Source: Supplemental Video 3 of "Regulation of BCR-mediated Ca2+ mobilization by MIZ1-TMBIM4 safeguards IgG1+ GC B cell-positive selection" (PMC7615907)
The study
The authors ask which transcription factors class-switched (IgG1+) mouse germinal center B cells depend on. They study Miz1 using mice whose B cells lose its POZ domain, needed for transcriptional activity (MIZ1 KO), and eYFP reporter controls.

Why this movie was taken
It appears to belong to the live calcium imaging of iGB cells, which are naive mouse B cells cultured into germinal center-like B cells, mostly class-switched. Cells carry the calcium dye Fura-2 and are stimulated through the B cell receptor with anti-Ig antibody during the recording. The single panel is a ratio image made in ImageJ: bound/free calcium dye, reflecting cytoplasmic calcium, on a colour scale from 0 (black/blue) through purple, red and orange to 5 (yellow/white). Scale bar 10 µm. There are 498 frames; no clock is printed, and the frame interval and moment of stimulation are not stated. The file has no descriptive caption and no genotype label: it may be control or MIZ1 KO, probably one of a pair with Video 2.

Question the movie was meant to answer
How does cytoplasmic calcium behave in these cells before and after stimulation, over time and from cell to cell?

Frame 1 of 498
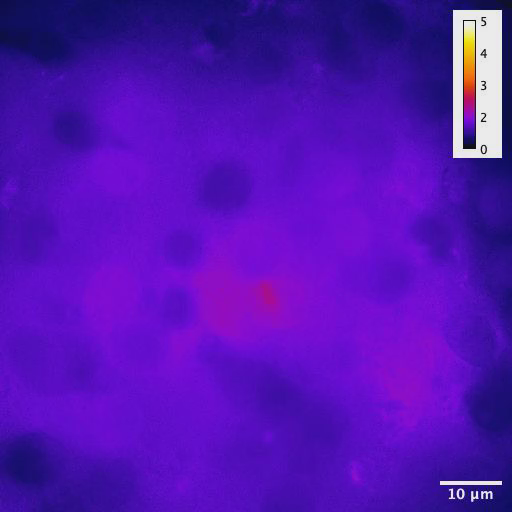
These are iGB cells, naive mouse B cells cultured into a germinal center-like, mostly class-switched state, and loaded with Fura-2 so that the ratio rises as cytoplasmic calcium binds the dye. A resting B cell keeps cytosolic calcium near 100 nM by pumping it out of the cell and into the ER. From other work, when anti-Ig crosslinks the B cell receptor, Syk and BTK activate PLCγ2, and the IP3 it makes opens ER channels. The emptied ER is sensed by STIM proteins, which open Orai channels so that external calcium sustains the signal. The experiment asks how strongly, how uniformly and for how long these cells respond; the genotype here is unknown.

The population looks mostly at rest, probably before stimulation. Several round, cell-sized bodies about 6–8 µm across read near 1, below their surroundings at roughly 1.5, and no cell approaches the top of the scale. The scale's evenly spaced labels read 0, 2, 3, 4 and 5, so they are rounded and every level is good only to about half a unit. The surrounding haze is probably out-of-focus cells or leaked dye in calcium-rich medium, so it should not be read as cytoplasmic calcium. One small central patch reaches about 2.3. It could be a spontaneously active cell or a damaged one leaking calcium inward; a single frame cannot decide.

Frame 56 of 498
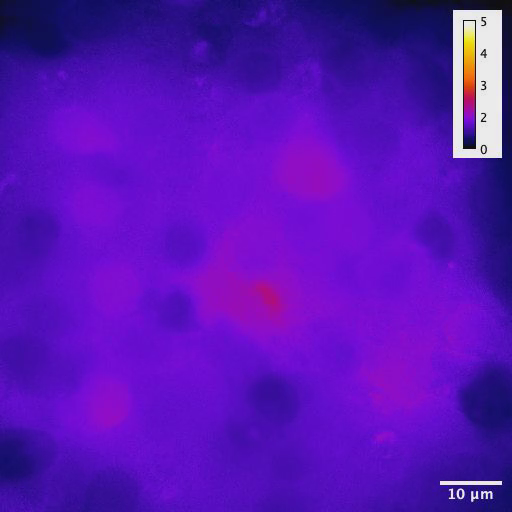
Individual cells are firing brief calcium pulses out of step with one another, so some of the low-calcium cells were only between pulses. The cell above the centre starts near 1.3, climbs to about 2, falls back into its surroundings, rises again to about 2.2 and is low once more by now. A lower-left cell also pulses twice, near frames 10 and 54. A cell at the upper left edge jumps from about 1.4 to 2 over frames 12–14, partly recovers, peaks again near frame 27 and is quiet by about 36. Two upper-left neighbours rise one after the other and then decline, while a cell above and right of centre is only now at its strongest.

Repeated rise and recovery suggests intact cells releasing ER calcium through IP3 receptors, then clearing it with SERCA and plasma-membrane pumps. This is probably spontaneous or tonic receptor activity, since anti-Ig would be expected to recruit many cells at nearly the same time, and several stay low throughout. Weak stimulation remains possible. The central patch stays near 2.3 without pulsing, which favours a damaged or chronically loaded cell over an oscillating one.

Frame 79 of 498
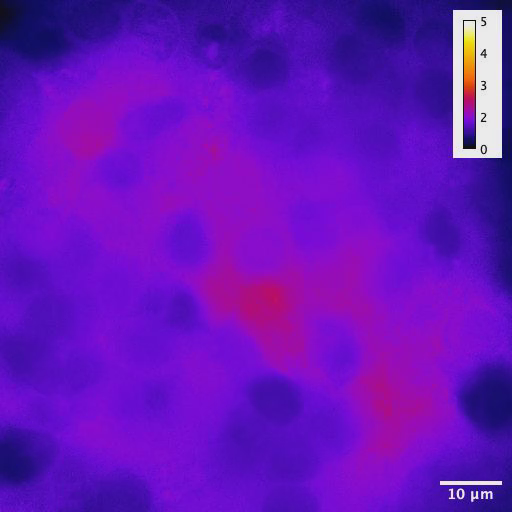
The cells pulse one at a time until, between frames 75 and 79, calcium begins to rise across much of the cluster at once. First, a cell at the right edge jumps to about 2.3 and sinks back over roughly ten frames. That fast rise and slower decay fit a burst of ER release followed by pump clearance. Other cells then take turns: one at the left edge, one above the centre, then one at the upper left.

At frame 69 every cell is jolted for a single frame, showing displaced edges between the two Fura-2 wavelengths, and then returns to its place. The paper's other calcium recording shows the same jolt at the same frame, so this is probably the anti-Ig antibody being added. The diffuse rise about six to ten frames later, running from upper left to lower right, is what receptor crosslinking would be expected to produce, with many receptors driving PLCγ2 and IP3 together. The delay is probably the time the antibody needs to reach and crosslink receptors and for IP3 to build. The rise still lacks clear cell outlines, so much of it comes from responders out of focus. More low-calcium round cells stand out as the haze around them brightens, and those cells have not responded yet.

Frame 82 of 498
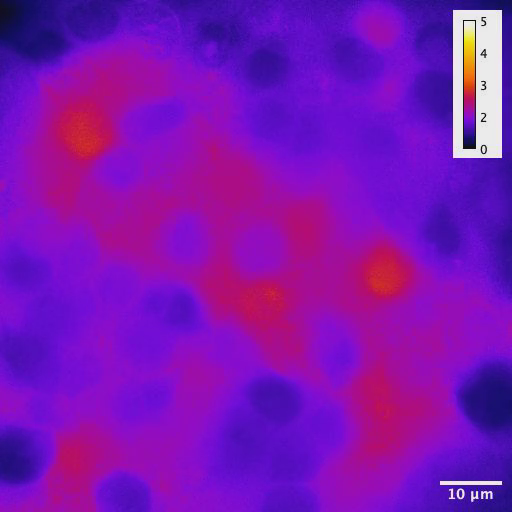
The cells are now being recruited into a shared calcium rise that builds with every frame, so B cell receptor stimulation is the most likely cause. Unlike the earlier diffuse rise, this one includes distinct cell bodies. A lower-left cell switches on first, from about 1.4 to 2.1 at frame 80. At frame 81 a cell right of centre jumps from about 2.1 to 2.7 and one at the top right from about 1.1 to 1.7, while the upper-left cell climbs steadily to about 2.7. A focus shift would not explain this staggered, cell-by-cell recruitment.

Anti-Ig probably drives PLCγ2 to make IP3 in all these cells, but each fires when its own IP3 crosses the threshold for regenerative ER release. Differences in receptor number or antibody arrival could set the delay. Many round cells still read about 1–1.7, so they are late or unresponsive. A round cell just above the centre stays near 2 as its surroundings rise past it, so it is not yet recruited. The rising haze probably comes from responders out of focus. The central patch also rises, to about 2.6, which weakens the damaged-cell reading, although the same haze could lift it.

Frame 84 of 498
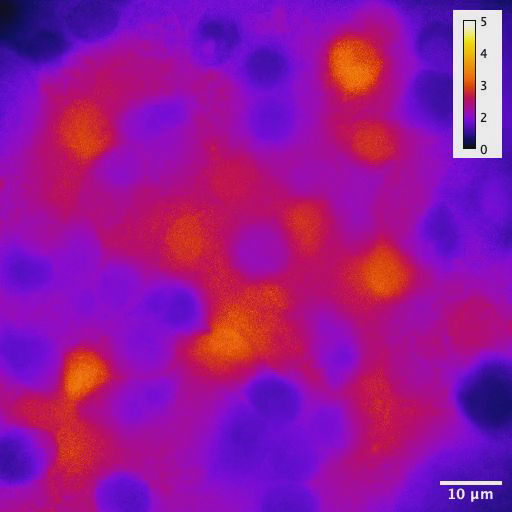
The B cells are now firing fast and nearly all-or-none, which strengthens the case for anti-Ig stimulation. A cell at the upper right and one at the lower left go from about 1.5 to above 3 within one frame. A frame later, a cell left of centre and another just below centre do the same. These levels exceed the earlier spontaneous pulses of 2.3–2.5. Such jumps fit regenerative ER release, in which calcium itself helps open IP3 receptors once IP3 is high enough. Not every cell is abrupt: the one beneath the upper-right responder climbs in steps to about 2.8.

Earlier responders hold or rise slightly, so release, probably with Orai entry beginning, is outpacing the pumps; two frames cannot show a plateau. Several cells still read 1–2 directly beside responders. Antibody arrival alone therefore explains the delays poorly, and cell-intrinsic differences, such as receptor number, viability or dye loading, seem more likely.

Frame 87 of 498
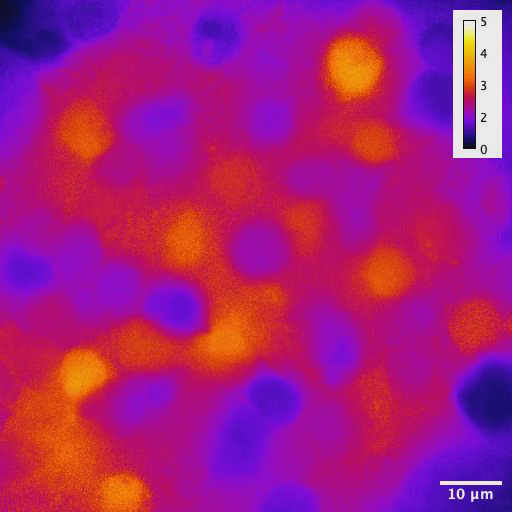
Recruitment is spreading into cells that had been lagging, so several of the low-calcium cells were slow rather than unresponsive. A cell at the bottom left stays near 1.7 through frame 85, then exceeds 3 by frame 86, and a very low cell in the lower-left corner jumps from about 1.3 to 2.4 at frame 85, again suggesting regenerative ER release. The left-edge cell above them instead climbs over three frames from about 1.6 to 2.6, and a low cell near the right edge also rises in steps. Probably their IP3 is building more slowly, or their pumps remove more of the released calcium.

Responders are not equal in strength either: the upper-right cell grows to about 3.5, while the one right of centre, which fired at frame 81, levels off near 3. No responder has returned to rest, which is consistent with Orai entry supporting release, but six frames is still shorter than the decay of an earlier spontaneous pulse.

A few cells remain low, including a pair below the centre, the round cell just above the centre and a very low area at the right edge, possibly lacking functional receptor or viability.

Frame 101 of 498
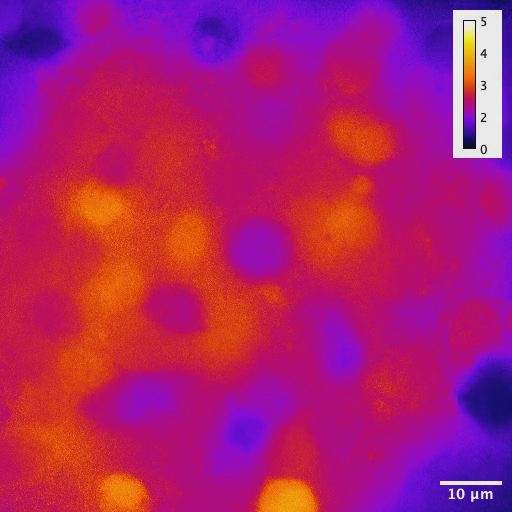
The population is still recruiting late cells while some early responders are already clearing calcium, so the shared response is made of staggered single-cell transients with different durations. The upper-right cell holds near 3.5 through frame 89, drops below 3 by frame 92 and merges into its surroundings. The right-of-centre cell declines too, more slowly. In these cells SERCA and plasma-membrane pumps probably now outpace release and Orai entry. The lower-left cell eases to about 2.9, whereas the bottom-left one stays near 3.4, perhaps sustained by stronger Orai entry.

New responders include a bottom-edge cell that switches on at frame 88 and is still building past 3.5, a left-side cell that reaches about 3.3 around frames 89–93 and holds, and its lower neighbour, which waits until frames 96–99. The low cell left of centre rises from about 1.8 to 2.7 by frame 91, then sinks, suggesting a weak, quickly cleared release. The upper cell of the low pair also responds: after changing little, it jumps from about 1.7 to 2.3 over frames 89–91 and stays near 2.2. It was late, not silent. The lower cell of the pair stays near 1.7, well below its surroundings, and the very low right-edge area does not change.

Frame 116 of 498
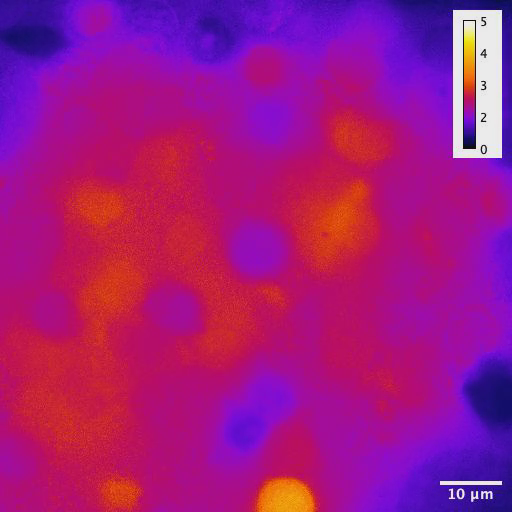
The population is passing its peak: pumps now outpace calcium supply in most responders, although their levels stay above the pre-stimulation baseline. The left-side cell that fired around frames 89–93 eases from about 3.3 to 2.9, and the cell left of centre holds near 3.1 until about frame 109, then fades into its surroundings. This probably reflects falling IP3 and partly emptied ER, with remaining Orai entry slowing the return to rest. The bottom-left cell also drops, to about 2.9, so any sustained entry there is short-lived; the bottom-edge cell, still near 3.7, is now the better candidate.

Timing remains cell-specific. The left-side cell's lower neighbour dips from about 3.1 to 2.8 by frame 109, then levels off. Two low cells, one above and right and one left of the low pair, rise abruptly from about 2.1 to 2.5 over frames 101–104. The population is falling at the time, so haze does not explain it: they are the latest recruits, more than twenty frames behind the first. The upper member of the low pair is already clearing its brief response, to about 1.9, while its lower member and the right-edge area remain unrecruited.

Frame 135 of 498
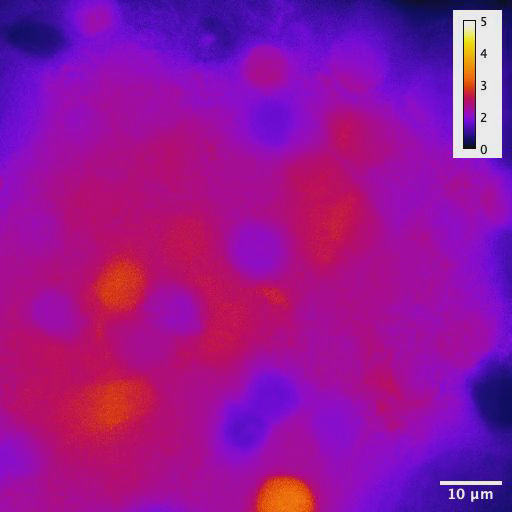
The population is now in its clearance phase, with SERCA and plasma-membrane pumps outpacing a shrinking calcium supply, yet some cells can still fire. The left-side cell fades into its surroundings by about frame 125 and the bottom-left one by 132. The responders above and right of the centre fall gradually, from about 3.0 to 2.7 in one and 2.7 to 2.3 in another, and even the bottom-edge cell eases from about 3.7 to 3.3, although it remains the best candidate for sustained Orai entry.

Against this decline, a lower-left cell body rises from about 2.5 to 2.9 over frames 131–135. It lies about one cell diameter from the strong lower-left responder, where a cell pulsed before stimulation, so it is more likely that neighbour than a second firing of the early responder. Its ER probably holds enough calcium, with IP3 still present, to release again. The left-side cell's lower neighbour stays near 2.9 and stands out more as its surroundings fall.

The two last-recruited cells keep pace with their surroundings, at about 2.3 and 2.6, so their late response is prolonged. Of the low pair, the upper cell continues back toward rest and the lower one stays unrecruited.

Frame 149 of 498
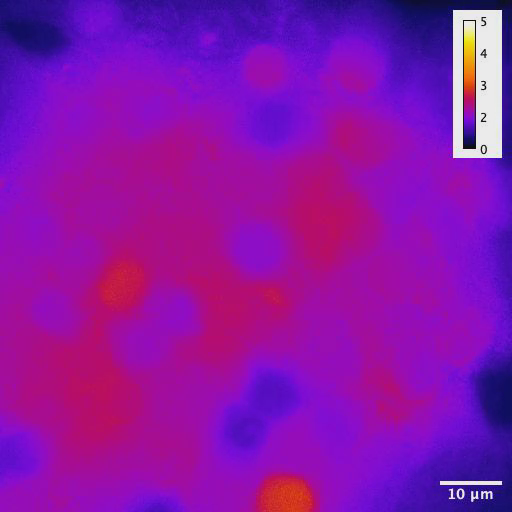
The responders keep clearing calcium and are converging on a shared, still-raised level, probably because IP3 and Orai entry are declining while SERCA and plasma-membrane pumps keep working. The lower of the two left-side cells now eases steadily from about 2.9 to 2.7, and the bottom-edge cell falls from about 3.3 to 2.8. Even the best candidate for sustained entry is therefore only slower to recover.

The lower-left cell's late pulse drops to about 2.5 by frame 139, so rise and fall together take under ten frames, much shorter than the strong responses to the surge. Such a short pulse fits a small ER release without lasting entry behind it. A faint rise in the same place near frame 146 is probably a weaker repeat, though overlapping haze makes this uncertain.

The upper member of the low pair is nearly back to rest, at about 1.5, and the lower one stays unrecruited. A body beside the low cell left of centre becomes clearer as it falls from about 2.3 to 2.1, probably another cell nearing its resting level.

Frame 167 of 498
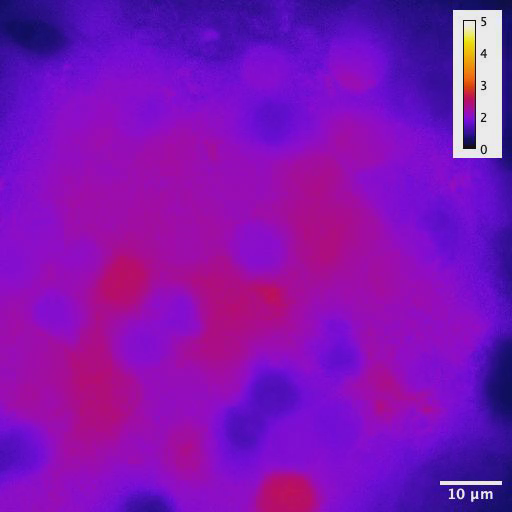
The B cells continue clearing calcium without any clear new firing, so pumps still outpace a fading supply. The bottom-edge cell falls smoothly from about 2.8 to 2.5, the lower left-side cell eases more slowly to about 2.5, and a round cell at the top drops from about 2.2 to 1.9. These gradual slopes, unlike the abrupt end of the lower-left cell's late pulse, suggest that SERCA and plasma-membrane pumps are working against slowly declining Orai entry.

Two cell-sized areas drop below their neighbours: one near the right margin becomes distinct by frame 155, and one above and right of the low pair deepens gradually from about 2.1 to 1.6. Both had risen during the surge, the first at frames 84–86 and the second as one of the last recruits near frame 103, so they are most simply responders returning to rest. The last recruit thus recovers fully within about sixty-five frames. A cell near the lower edge stands out at about 2.3, but mostly because its surroundings fall, so it probably reflects slower clearance rather than renewed release. The lower member of the pair remains unrecruited, and its upper member has returned to rest.

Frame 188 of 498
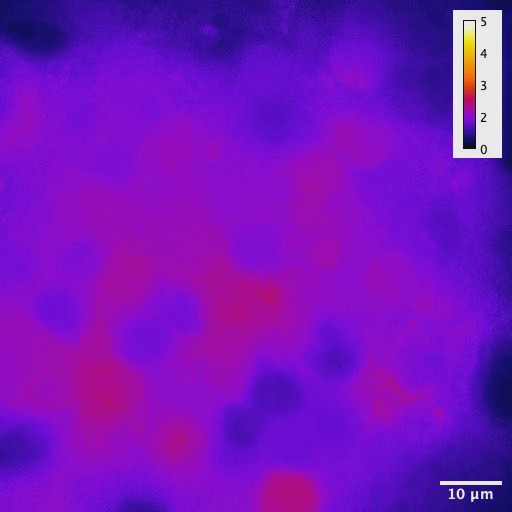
Most B cells are still clearing calcium, but the cell at the upper left edge of the field starts pulsing again. It is near 1.5 through frame 171, reaches about 2.2 by 174, sinks to about 1.9 by 182, rises slightly to about 2 at 185 and falls to about 1.8 by 188. Recovery between the pulses argues against leakage through a damaged membrane, and the cell's edge stays in place, so drift into view is unlikely. Moderate IP3 is probably letting the ER release calcium repeatedly, with SERCA resetting it each time. The same cell pulsed near frames 14 and 27 with a similar height and spacing, ten to thirteen frames, so its own tonic activity returning is more likely than leftover anti-Ig signalling, which cannot be excluded.

Elsewhere, the lower left-side cell drops from about 2.5 to 2.2, while the bottom-edge cell eases only to about 2.3. Such unequal recovery suggests differing residual Orai entry or pump capacity. The round cell at the top falls to about 1.6, near its surroundings, and the lower cell of the low pair remains unrecruited.

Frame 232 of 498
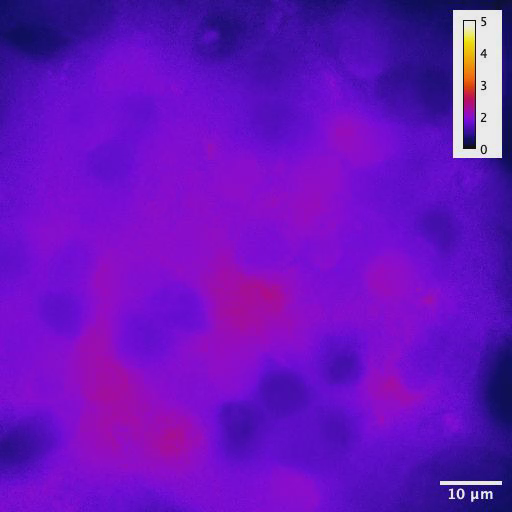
The B cells are nearing their pre-stimulation range, with pumps clearing the remaining calcium while small, scattered pulses continue. The bottom-edge cell holds near 2.3 until about frame 203, then falls to about 2.0 by 232, so its proposed Orai entry was prolonged but finite. Two round cells near the top sink to about 1.3 and 1.6.

The upper-left edge cell shows only a weak third shoulder, at about 1.8 near frames 190–196, and is quiet by 210, so each release in the series is smaller than the last, as expected if its ER refills only partly between pulses. A cell above the centre reaches about 2.1 near frame 196 and loses its contrast by 203. A lower-left body fluctuates around 2.2–2.3 until about 217, then declines. These pulses probably reflect resumed tonic activity or residual IP3 acting on refilled ER; their small size fits either.

The central patch has returned to about 2.3, its level before stimulation, so chronic calcium loading again seems likely. The lower cell of the low pair stays unrecruited, and another low body to its right becomes clearer, probably unmasked by falling haze.

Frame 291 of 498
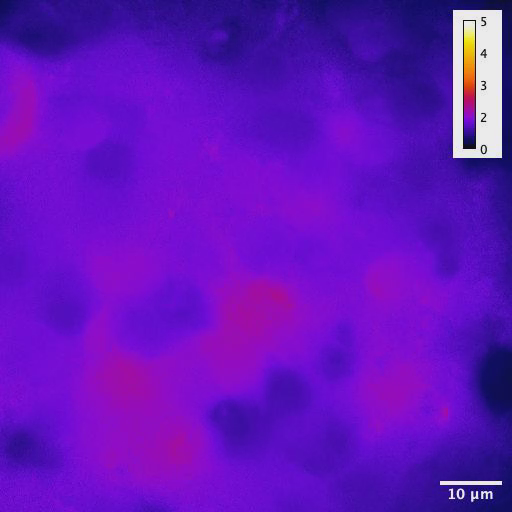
Most of the B cells have returned to roughly their pre-stimulation range, so the interval is mainly slow pump clearance with a little renewed signalling. The bottom-edge cell, the slowest strong responder, sinks from about 2.0 into its surroundings by about frame 252–261, which ends its prolonged response.

The upper-left edge cell is quiet through about frame 275, jumps to about 2.1 by 278, sinks to about 1.8 by 284 and rises again to about 1.9 near 290–293. This repeats its earlier pattern of a fast first pulse followed by a smaller one about twelve frames later. Its ER has evidently refilled and can release again after a long silence, from tonic receptor activity or residual IP3. A cell left of the centre fluctuates weakly, between about 1.95 and 2.15.

The lower member of the low pair and the low body to the right change outline, and a low cell near the right margin lengthens, each differently, so drift alone is a poor explanation. They may be living, motile cells, which would weaken lost viability as the reason for the lower cell's silence, though shifting overlap with neighbours could mimic this.

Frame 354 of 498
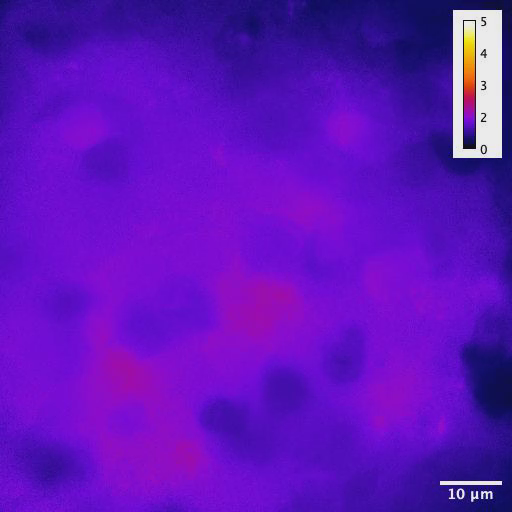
The B cells are now close to a steady resting state, with pumps roughly balancing leak and only weak signalling left. The upper-left edge cell fades to a faint rim by frame 301, brightens once more to about 1.8 near 303–304 and disappears by 312. This third, smaller pulse comes about twelve frames after the second, so the cell again fires a short, fading series, its ER probably refilling only partly each time. The weak fluctuation left of the centre also fades. A small cell at the upper left brightens slowly from about 1.7 to 1.9 by 354, too gradually for regenerative release; slight tonic entry or shifting overlap is more likely. Another above and right of the centre stays near 1.9 and stands out mainly against its surroundings.

The central patch stays near 2.2, consistent with chronic loading, and the lower cell of the low pair remains low. The low body at the lower left spreads inward while the one near the right margin fades, so cells are probably still moving. The very low right-edge area, below 1, widens and gains an angular outline; it may be a dye-poor gap rather than a silent cell.

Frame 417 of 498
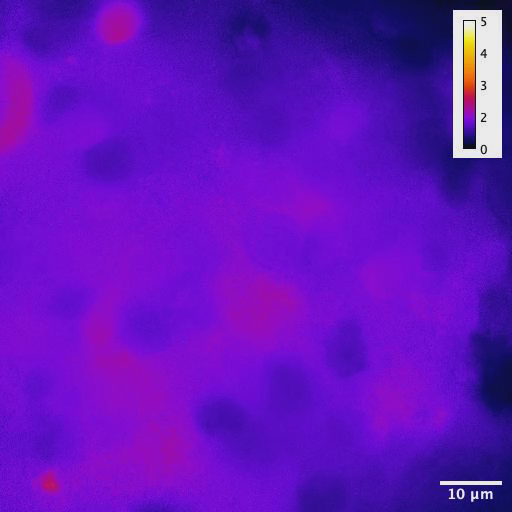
Most of the B cells remain near rest, with pumps matching leak, but two cells at the upper left show raised calcium on very different timescales. The upper-left edge cell is silent through about frame 412, then jumps from about 1.4 to 2.1 by 415. If this is the cell that pulsed before, its ER has refilled enough for another release driven by tonic receptor signalling or residual IP3. A round cell near the top first appears around frames 366–372 where none was visible, then climbs gradually from about 1.6 at frame 385 to 2.2. That is too slow for regenerative release; it is probably settling into view, with slow entry or weakening pump activity as alternatives.

A body only about 3 µm wide appears at the lower left by frame 365, moves about 3 µm inward and stays near 2.4. It is probably a cell fragment unable to clear calcium, not a pulsing cell.

The two small cells that stood out fade, so neither was a lasting response. The lower cell of the low pair remains low; its upper neighbour loses contrast, probably through shifting overlap.

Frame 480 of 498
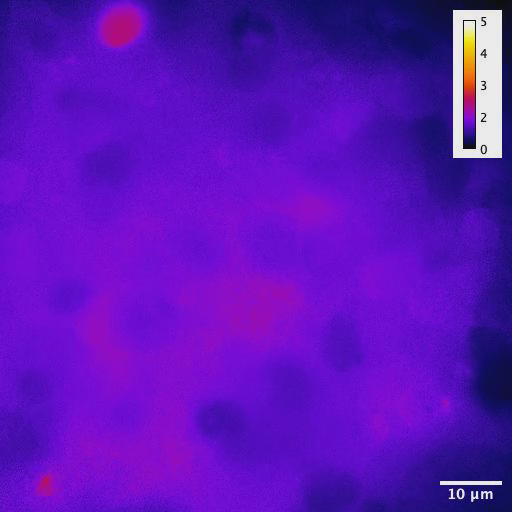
Most B cells stay at rest, with pumps balancing leak, while the two upper-left cells diverge. The upper-left edge cell sinks to about 1.9 by frame 421, rises slightly again to about 2 at 425–427 and is gone by about 440. As in its earlier series, a smaller second pulse follows the first by about eleven frames, so its ER probably reloads only partly before the next release and its pumps then clear the rest. A cell left of the centre brightens faintly to about 2.0 at 427 and is lost by 438, possibly a small pulse of the same kind.

The round cell near the top remains raised instead. It dips to about 2.1 near 436, recovers to about 2.2 by 445, holds, and then climbs slowly to about 2.3 by 480. One small dip is weak evidence of signalling: slow entry, incomplete clearance or a small focus change could each explain this course.

A round body emerges at the right edge by 449–459 at a low level, more likely a cell moving into view than one signalling. The central patch eases slightly, to about 2.1, the small lower-left body stays near 2.4, and the lower cell of the low pair remains low.

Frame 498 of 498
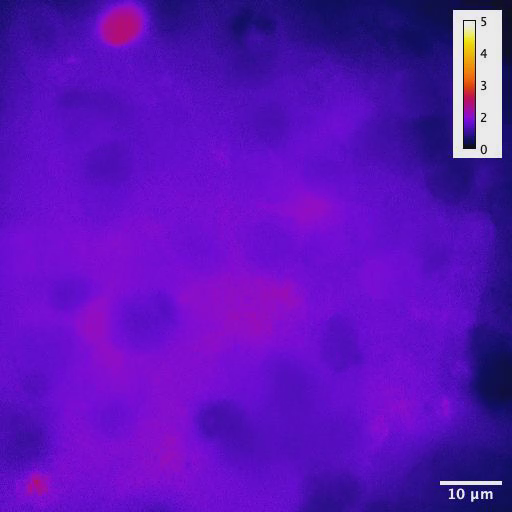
The B cells end the recording at rest as a population, with pumps balancing leak and no new calcium pulse. The upper-left edge cell stays silent, and the round cell near the top holds near 2.4. Neither moderate ongoing entry nor poor clearance can be excluded there, but it is an exception, not a second population response.

The low cell left of the centre stands out gradually, falling from about 1.7 to 1.55. It may be clearing its last calcium, but a shift in overlapping neighbours would look the same. The small lower-left body drifts about 1.5 µm outward and blurs slightly while nearby cells stay put, as expected of a loose fragment.

The lower cell of the pair below the centre never clearly joins the response; its upper neighbour did, late and briefly, so silence and delay can look alike in adjacent cells. Overall, this movie shows sparse pulses, a staggered surge that is probably receptor-driven, and uneven recovery to the starting level; without a genotype label, it cannot show what Miz1 contributes.

